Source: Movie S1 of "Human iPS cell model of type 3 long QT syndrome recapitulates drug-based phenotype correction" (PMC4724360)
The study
The authors reprogram skin fibroblasts from a patient with a heterozygous p.R1644H mutation in the cardiac sodium channel gene SCN5A, and from a healthy donor, into hiPSCs. They differentiate these towards heart muscle cells, and study their electrical behaviour and drug responses.

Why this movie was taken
It is part of the basic characterization of the patient line. It shows one embryoid body (EB), a free-floating 3D cell aggregate, made from R1644H hiPSCs by a directed cardiac differentiation protocol (EBs formed in V-bottom wells with FGF2, BMP4 and CHIR99021, then treated with the Wnt inhibitor IWP-2). No drug test is mentioned for this movie. Single panel, transmitted light, with no fluorescent marker described; the pink background is not a reporter signal. 41 frames; frame interval, age of the EB and scale are not given.

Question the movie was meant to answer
What, if anything, does an EB made from the patient cells by this protocol do over the recording, and in which parts of it?

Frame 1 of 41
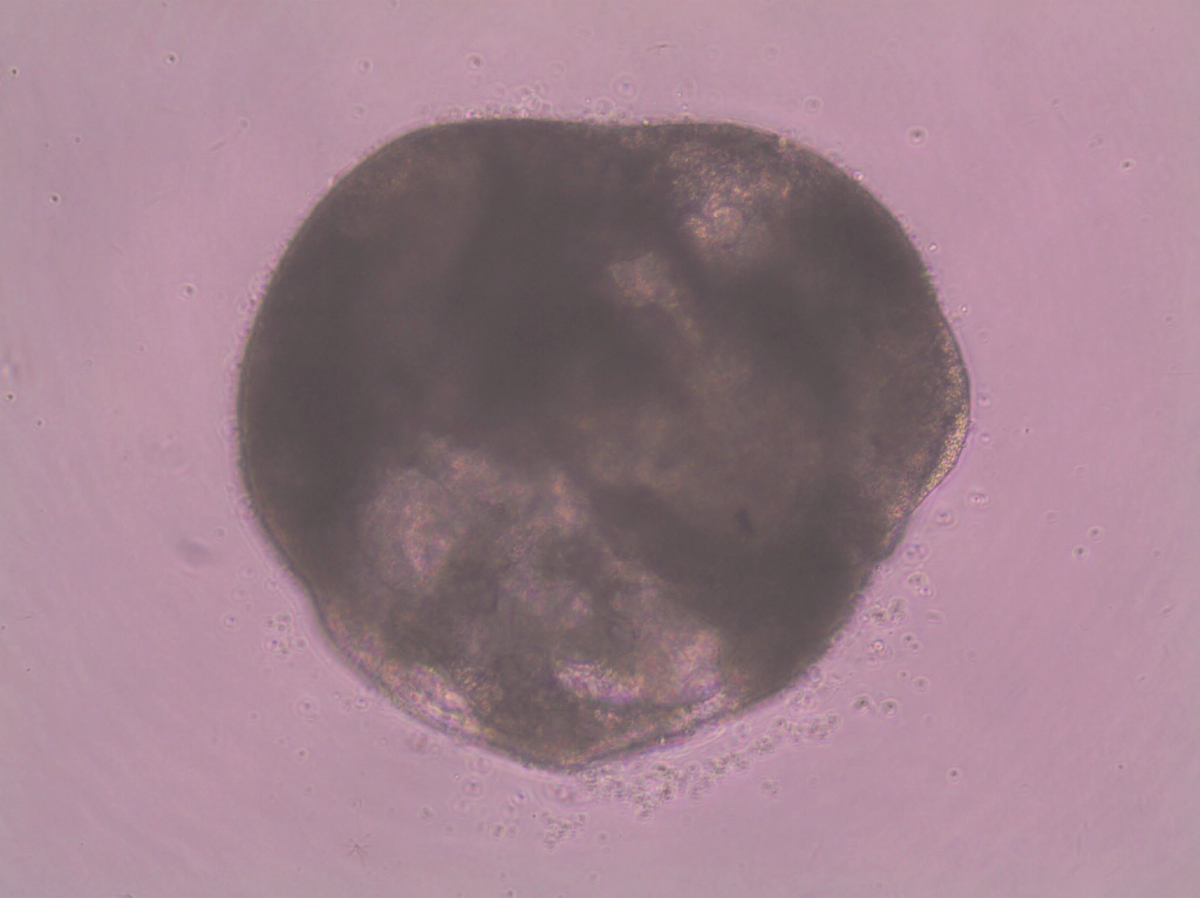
This embryoid body is a compact ball of patient-derived cells that the protocol has pushed toward heart muscle: in other work, FGF2, BMP4 and CHIR99021 induce mesoderm, and blocking Wnt with IWP-2 then favours cardiac fate. If cardiomyocytes formed and coupled through gap junctions, spontaneous action potentials should spread among them, letting calcium in to trigger actin-myosin shortening, followed by relaxation. SCN5A encodes Nav1.5, the channel behind the fast upstroke; long QT type 3 mutations typically let it inactivate incompletely, so a persistent inward current prolongs the action potential. This recording can test whether the tissue contracts and where, but not the sodium current itself.

The aggregate is intact and cohesive, with a smooth, continuous surface and only a few loose, probably shed or dying cells outside. It is not uniform inside: thick, densely packed tissue blocks light over much of the body, while the lower lobe and smaller patches elsewhere transmit more, probably because they are thinner or enclose fluid-filled cavities. Neither texture identifies cardiomyocytes without a marker, and one still cannot show whether the tissue is relaxed or mid-contraction. A beat would appear as local inward pulling and recoil, unlike drift, which would carry the whole body along unchanged.

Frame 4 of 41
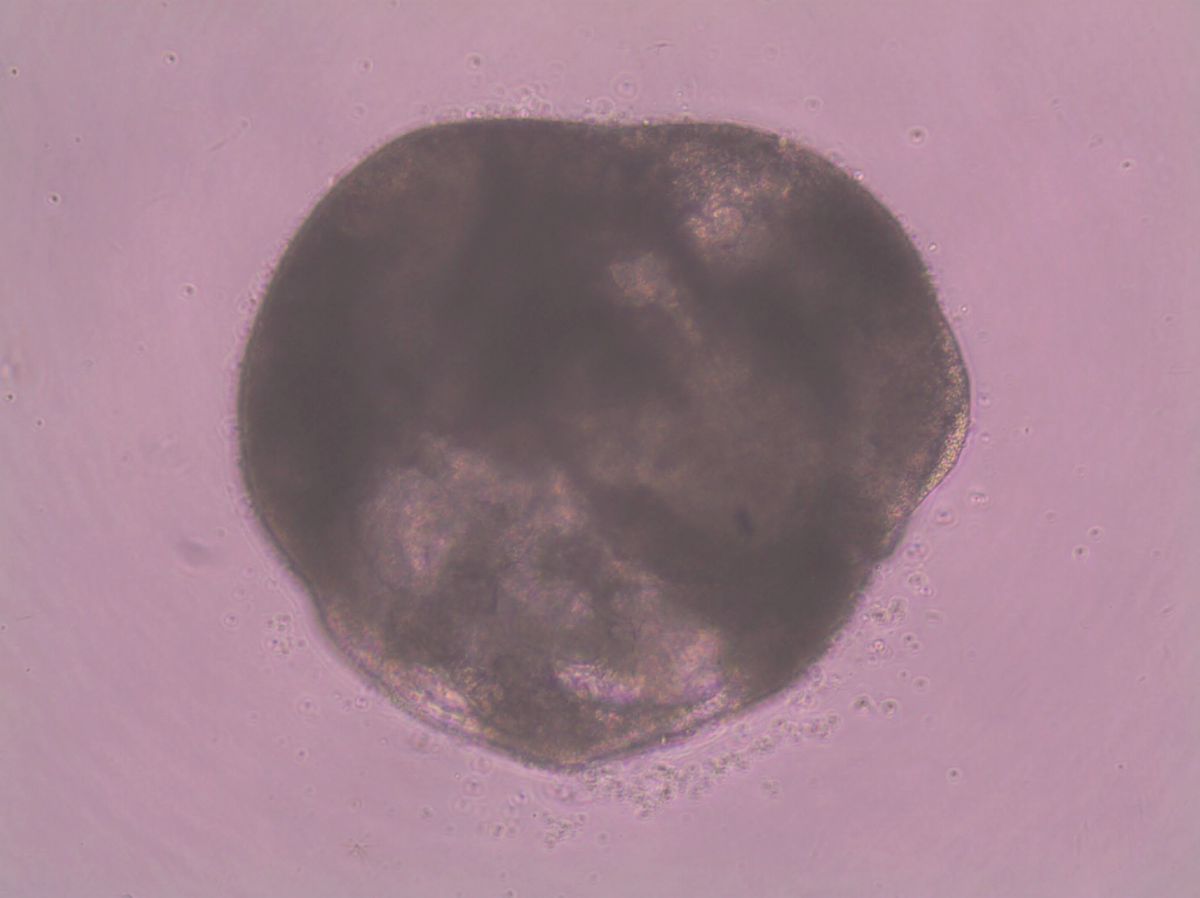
The embryoid body is mechanically quiet, apart from a slow settling of the lower lobe and the notched flank beside it. That flank creeps inward by only about a thousandth of the body's width, less with each frame, and the lobe's tip draws in slightly too. The dense body and the loose cells outside hold position, so this is neither drift nor fluid carrying the aggregate. No region pulls inward and recoils.

A small movement that slows down fits passive, viscoelastic tissue returning to its resting shape, so the recording may open in the tail of an earlier contraction; slow relaxation after handling would look the same.

The quiet does not show that the tissue lacks cardiomyocytes. Spontaneously active heart muscle relaxes between action potentials, when cytosolic calcium is low and few cross-bridges form. The cells could equally be non-contractile, or too few or too deep to deform the mass. With the frame interval unknown, the pause says nothing about beating rate or a sodium-channel effect.

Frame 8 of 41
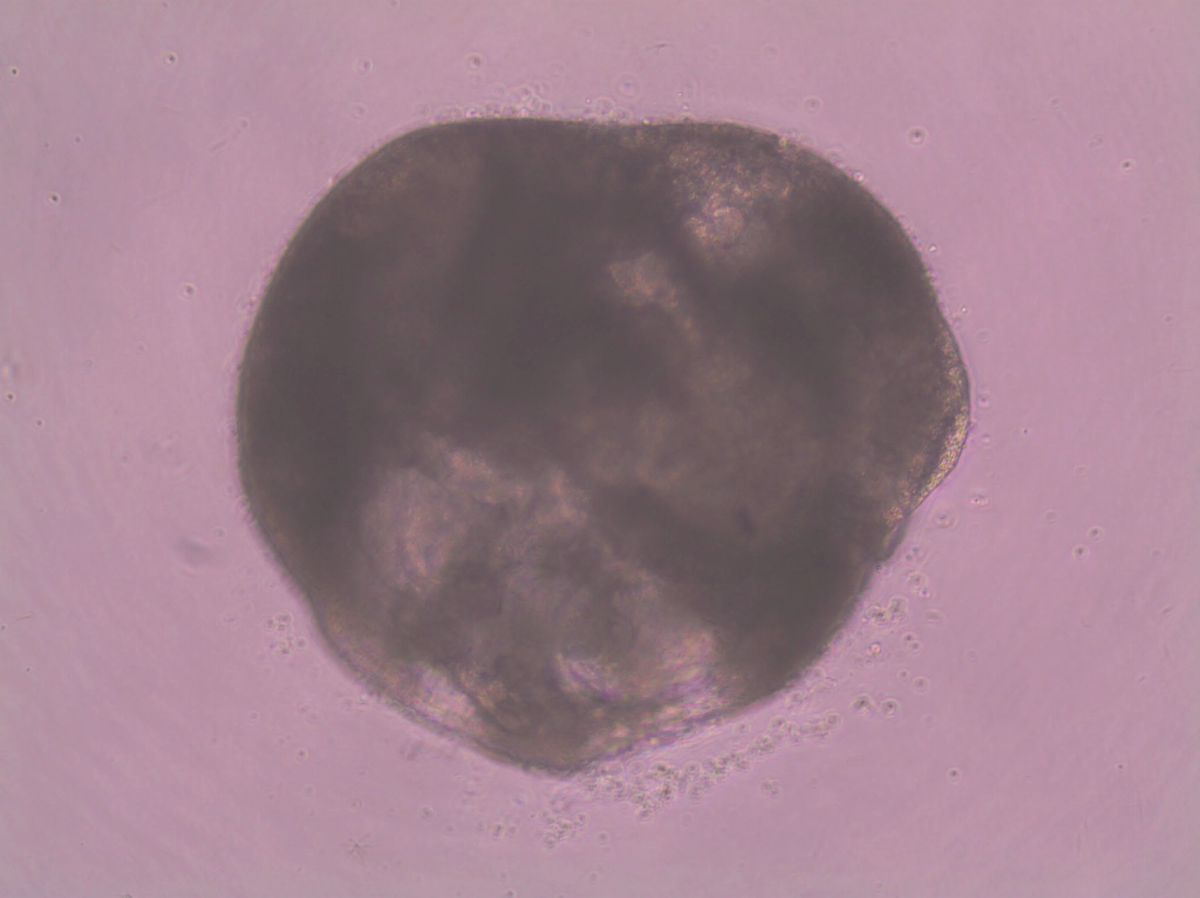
The embryoid body contracts, and the movement starts on the flank opposite the notch, one frame before it reaches the lower lobe. In frame 7 the thin, light pocket along that flank broadens and slides slightly toward the lobe, and the upper light patch shifts too, while the lobe and the notched flank are still essentially at rest. In frame 8 the opposite flank has largely sprung back and the lobe deforms much more: its larger pocket near the lower edge shortens, a clear gap opens near the lower flank, the notch smooths out as that flank is pushed outward, and the tip is pushed out to a point. Nearly all loose cells stay put, so the aggregate is deforming rather than drifting.

Tissue that moves before the lobe cannot be pulled by the lobe's visible shortening. The order therefore suggests that excitation arises on or near the opposite side and spreads through coupled cardiomyocytes to the lobe, where calcium entry triggers stronger or less restrained shortening. Muscle hidden in the dense body could still lead both. The lobe is blurred, so frame 8 probably catches it in mid-movement. One contraction does not establish rhythm.

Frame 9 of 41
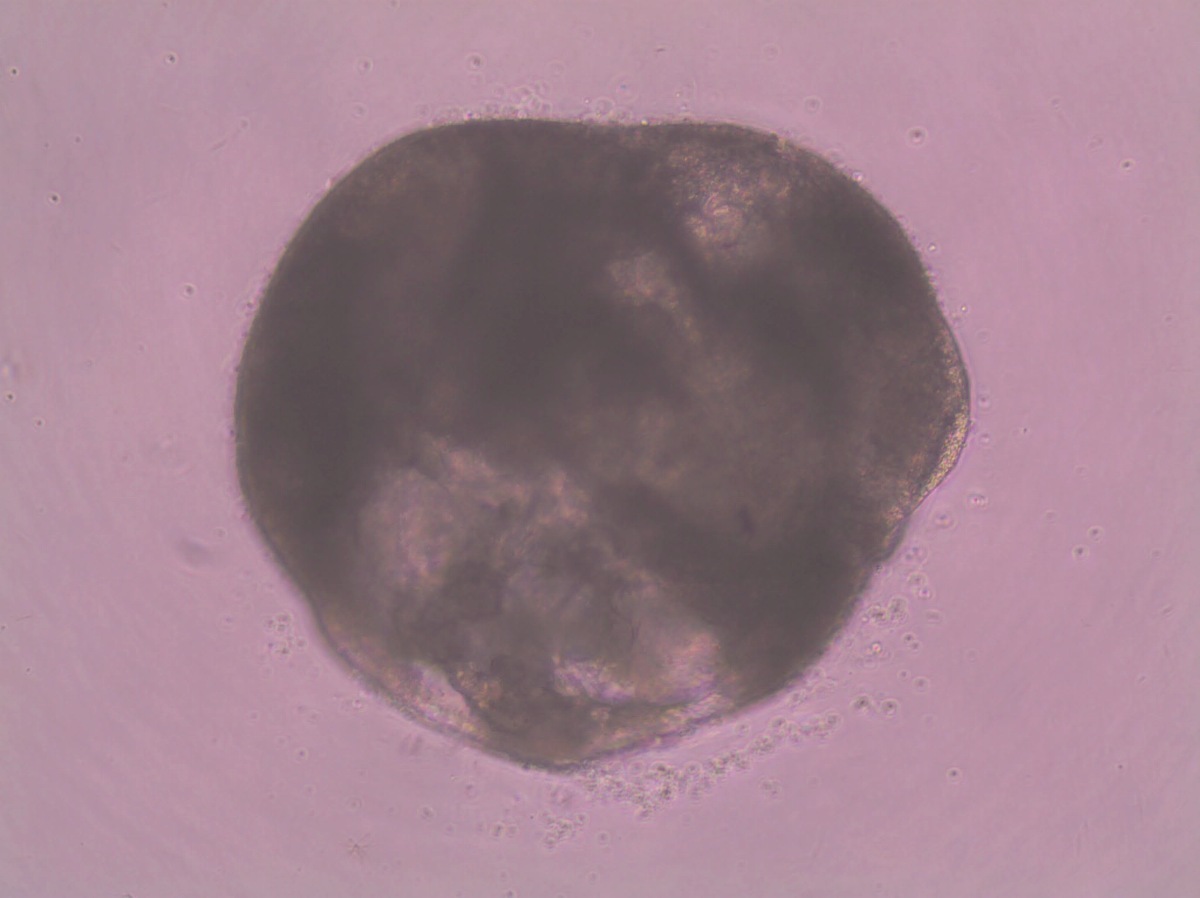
The lower lobe is still contracted, although its pieces are rearranging. The larger pocket near the lower edge lengthens again, but mainly because its two ends move unequally: the pocket as a whole stays displaced toward the notched flank, the gap near the lower flank stays open with a sharp inner border, and the middle of that flank is pushed slightly farther outward than before. The pointed tip has retreated only a little. The upper body is carried along by a very small amount, and most loose cells hold position.

The muscle therefore has not yet let go. Probably some cardiomyocytes are already releasing cross-bridges as calcium is pumped back into the sarcoplasmic reticulum and exported, while others still hold tension, so neighbouring parts of the lobe move in different directions. Since frame 8 was blurred, peak deformation may fall between these two frames. The bulging flank could be contracting itself, or could be tissue displaced by the shortening lobe.

The opposite flank, which moved first, is now close to its resting place, so its activity is earlier as well as smaller. One beat establishes neither rhythm nor any sodium-channel effect on action-potential duration.

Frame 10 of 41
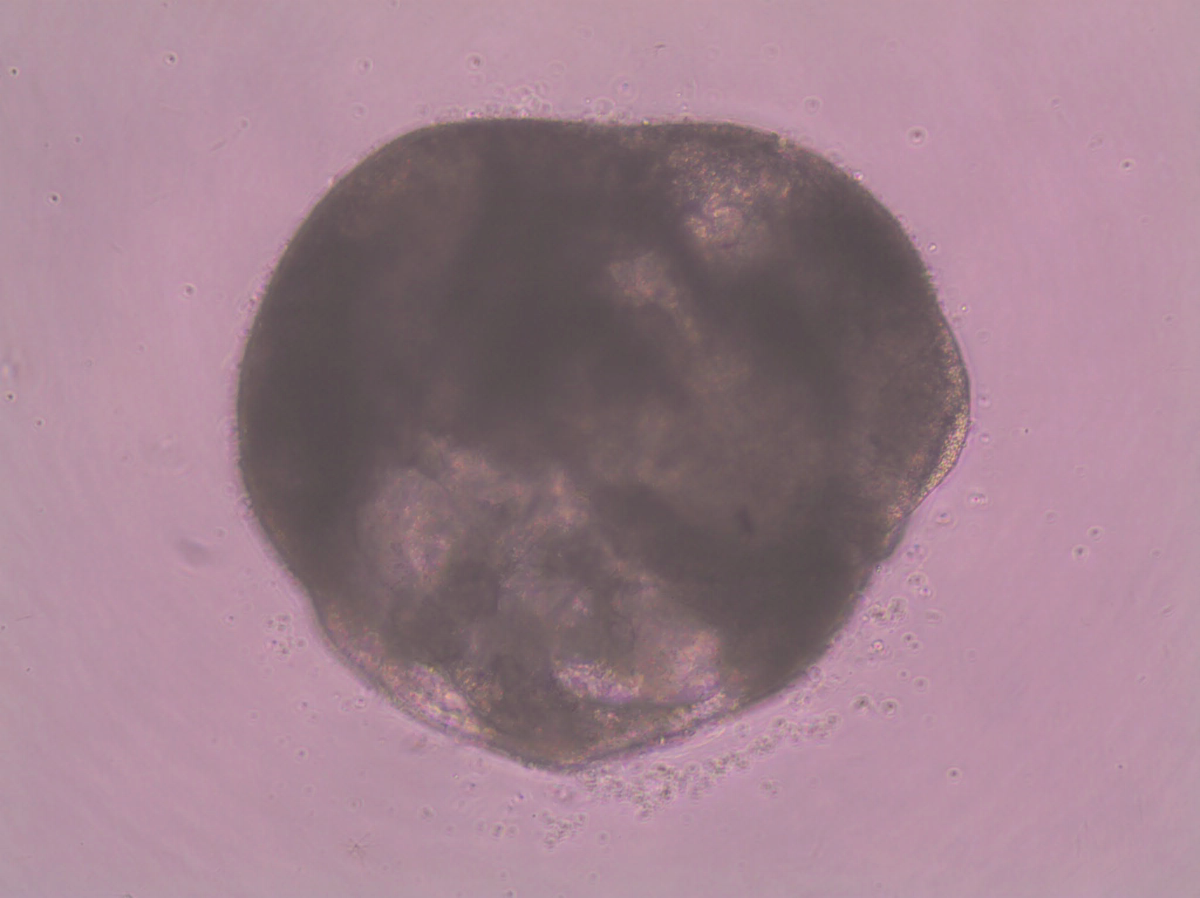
The lower lobe now relaxes, and most of the recoil falls in this one frame. The notched flank, pushed outward during the contraction, returns most of the way and its notch is back; the clear, sharp-edged gap near the lower flank gives way to granular tissue; the larger pocket slides back almost to its resting place, and the tip retreats. The upper outline barely moves and most loose cells stay put.

Probably cytosolic calcium has fallen far enough for most cross-bridges to detach, so the stretched surroundings spring back. The flank bulges while the lobe is shortened and returns when the lobe lets go, which is what passively displaced, nearly incompressible tissue would do, so it need not contract itself. The granular tissue may simply have moved back into the focal plane. A second contraction is still needed to show rhythm.

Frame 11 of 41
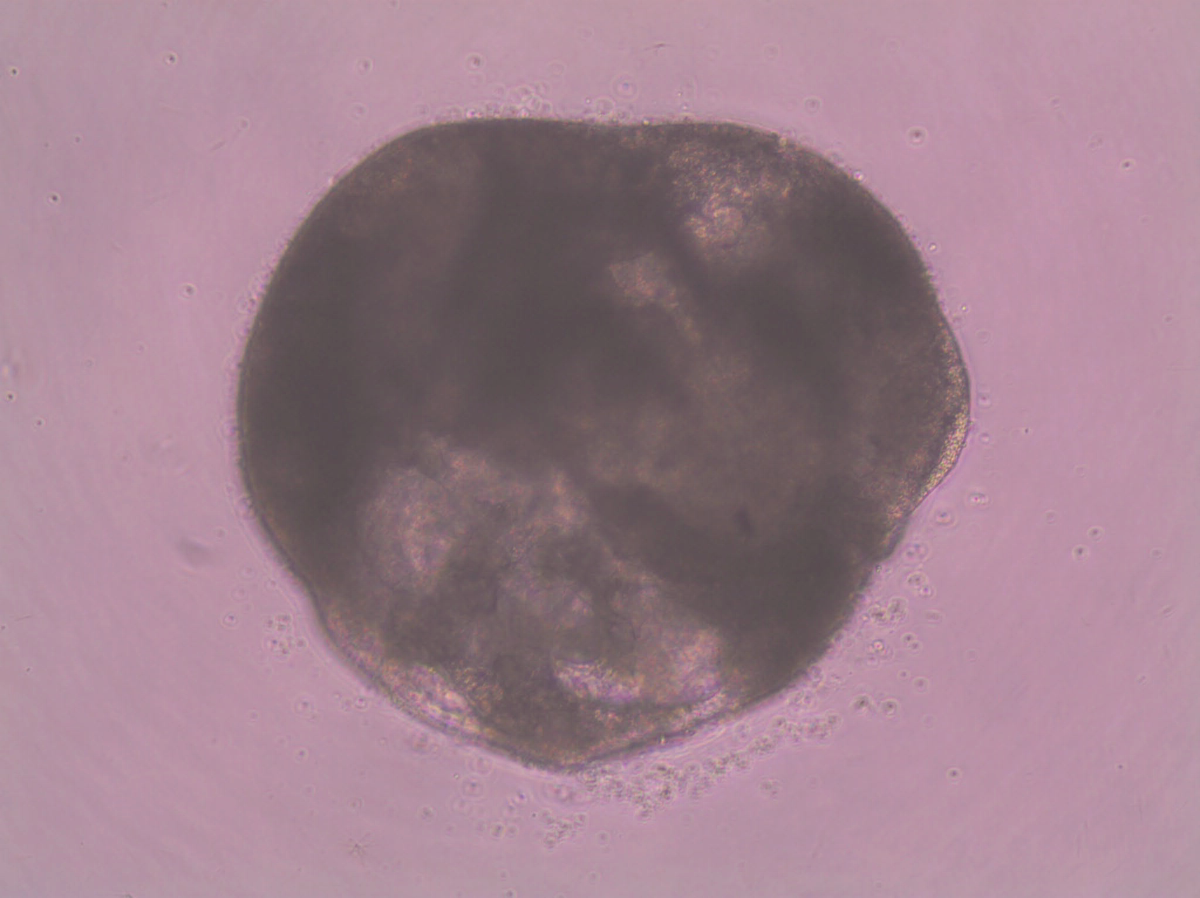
The lower lobe has almost stopped moving and is probably close to its resting state. Both lower pockets, the granular tissue beside them and the blunt tip nearly match frame 10, and the flank notch persists. The flank above it still draws inward very slightly, by far less than in the previous frame. The upper body and loose cells stay put.

The time course of the whole beat is therefore an early, small movement of the opposite flank, abrupt deformation of the lobe one frame later, about two frames in the contracted state, one large recoil and then slow settling. That fits cardiomyocytes that have cleared most of their cytosolic calcium, leaving few attached cross-bridges and only viscoelastic creep of the surrounding tissue. It argues against a lasting rearrangement. Mechanical quiet does not show when the membrane repolarized, and without a frame interval the relaxation time cannot be tied to the SCN5A mutation. Whether a pacemaker-like cell group will trigger another beat remains open.

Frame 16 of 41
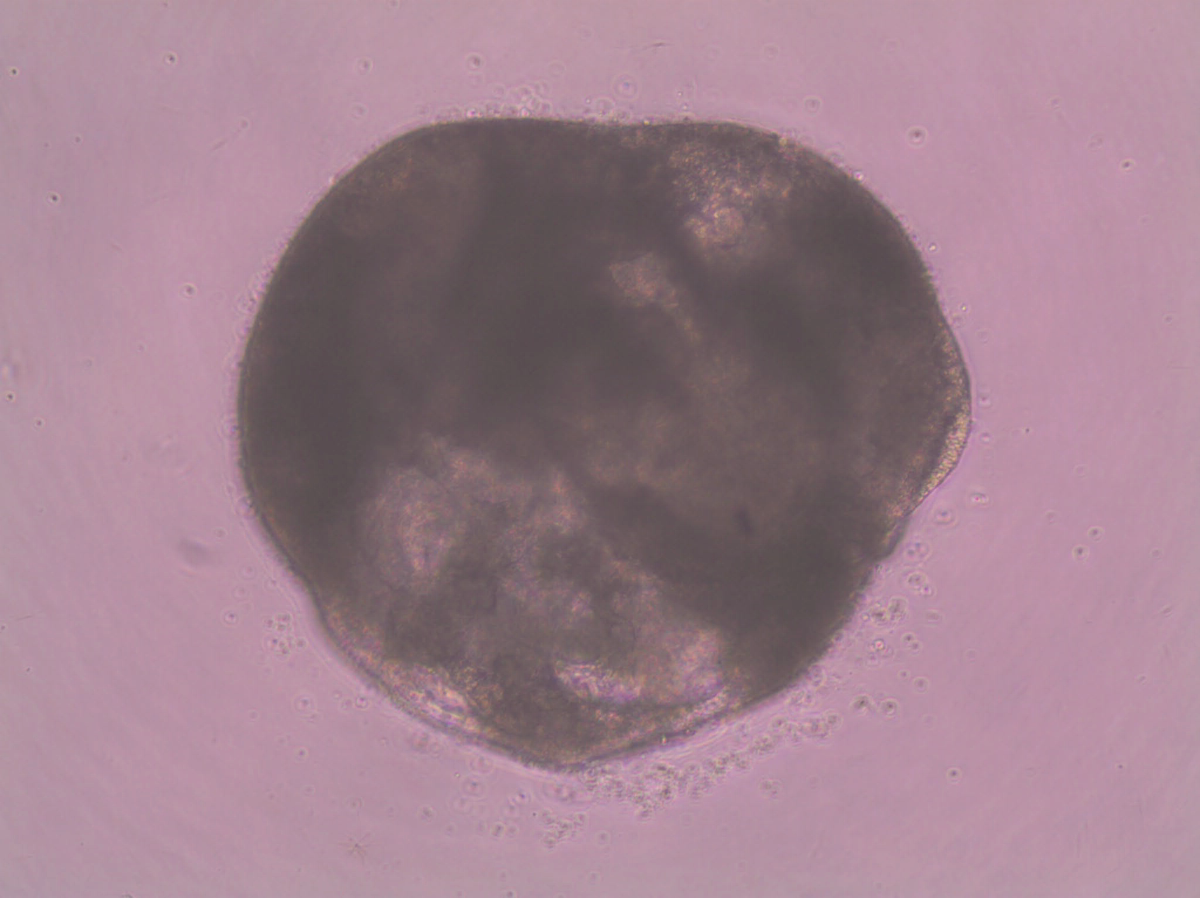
The lower lobe rests through frame 16, but a new movement is just beginning on the opposite side of the embryoid body. The lobe keeps the shape it had settled into by frame 11, with only slow residual settling. In frame 16, however, the light pocket on the flank opposite the notch and the upper light patch shift very slightly, a fainter version of the movement that came before the first contraction.

The long return supports a brief twitch followed by a diastole-like pause, in which cytosolic calcium is probably low and few cross-bridges are attached. In other work, immature hiPSC-derived cardiomyocytes can depolarize slowly in such pauses through pacemaker current and calcium cycling. The movement now appearing away from the resting lobe suggests that the next excitation has reached muscle there first. No extra twitch followed the relaxation, so nothing here suggests an aftercontraction, although one cycle cannot exclude arrhythmic activity. A second deformation of the lobe is still needed to establish rhythm.

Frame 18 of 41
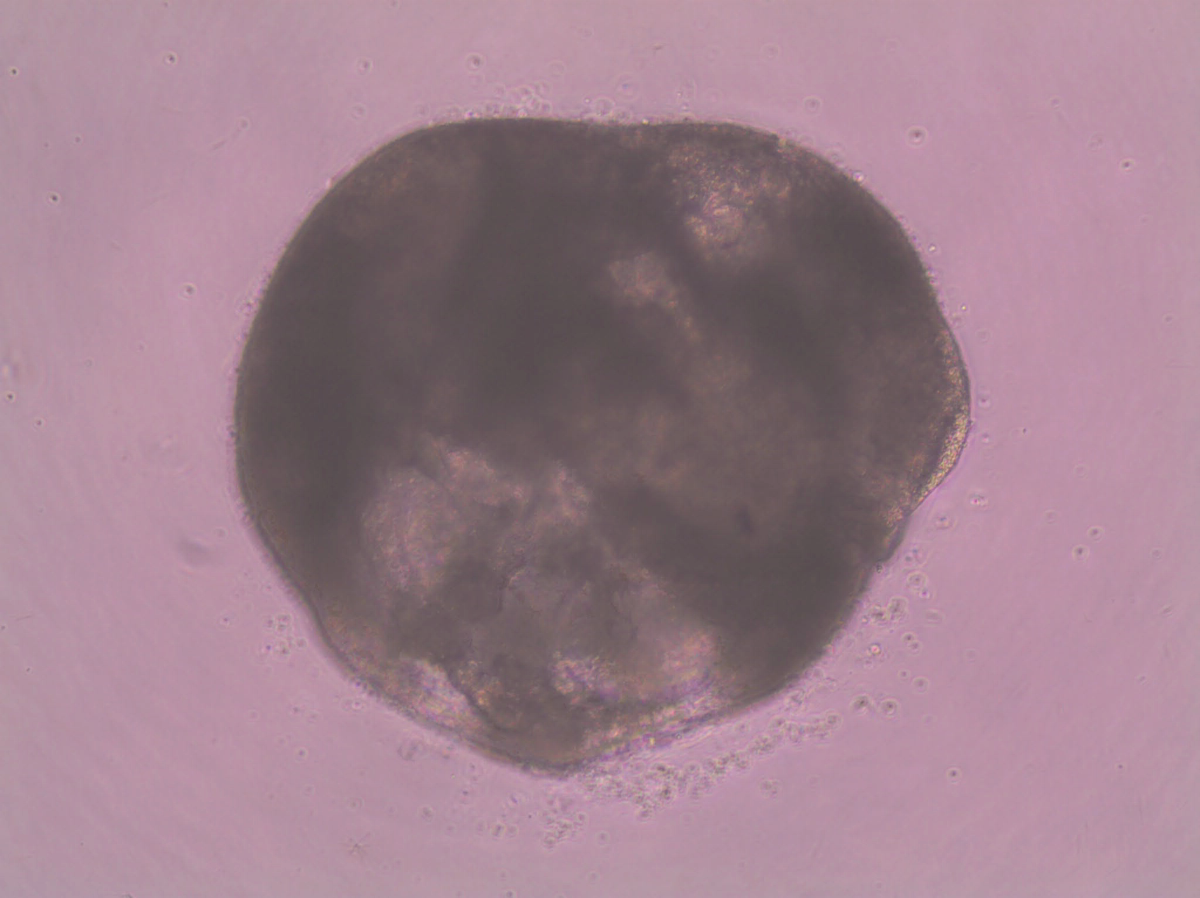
The embryoid body beats again, in the same places and the same order, so it is now best read as containing spontaneously active heart muscle. In frame 17 the light pocket on the opposite flank and the upper light patch shift clearly, while the lower lobe has made only a slight first movement around its pockets. By frame 18 the opposite flank is recovering and the lobe is fully deformed: the larger pocket has shortened, the flank notch has flattened, the tip is pushed out to a sharper point and the clear gap near the lower flank has reopened. The loose cells stay put.

The repeated lead of the opposite side makes shared excitation more likely than two independent rhythms: probably a pacemaker-like source on or near that side fires and the impulse reaches the lobe about a frame later through coupled cells. The lobe cannot be passively pulling tissue that moves before it does. A leading group hidden in the dense body remains possible.

The lobe contractions are ten frames apart, but two beats give only one interval, so regularity is untested, and the rate cannot be converted to time or tied to SCN5A.

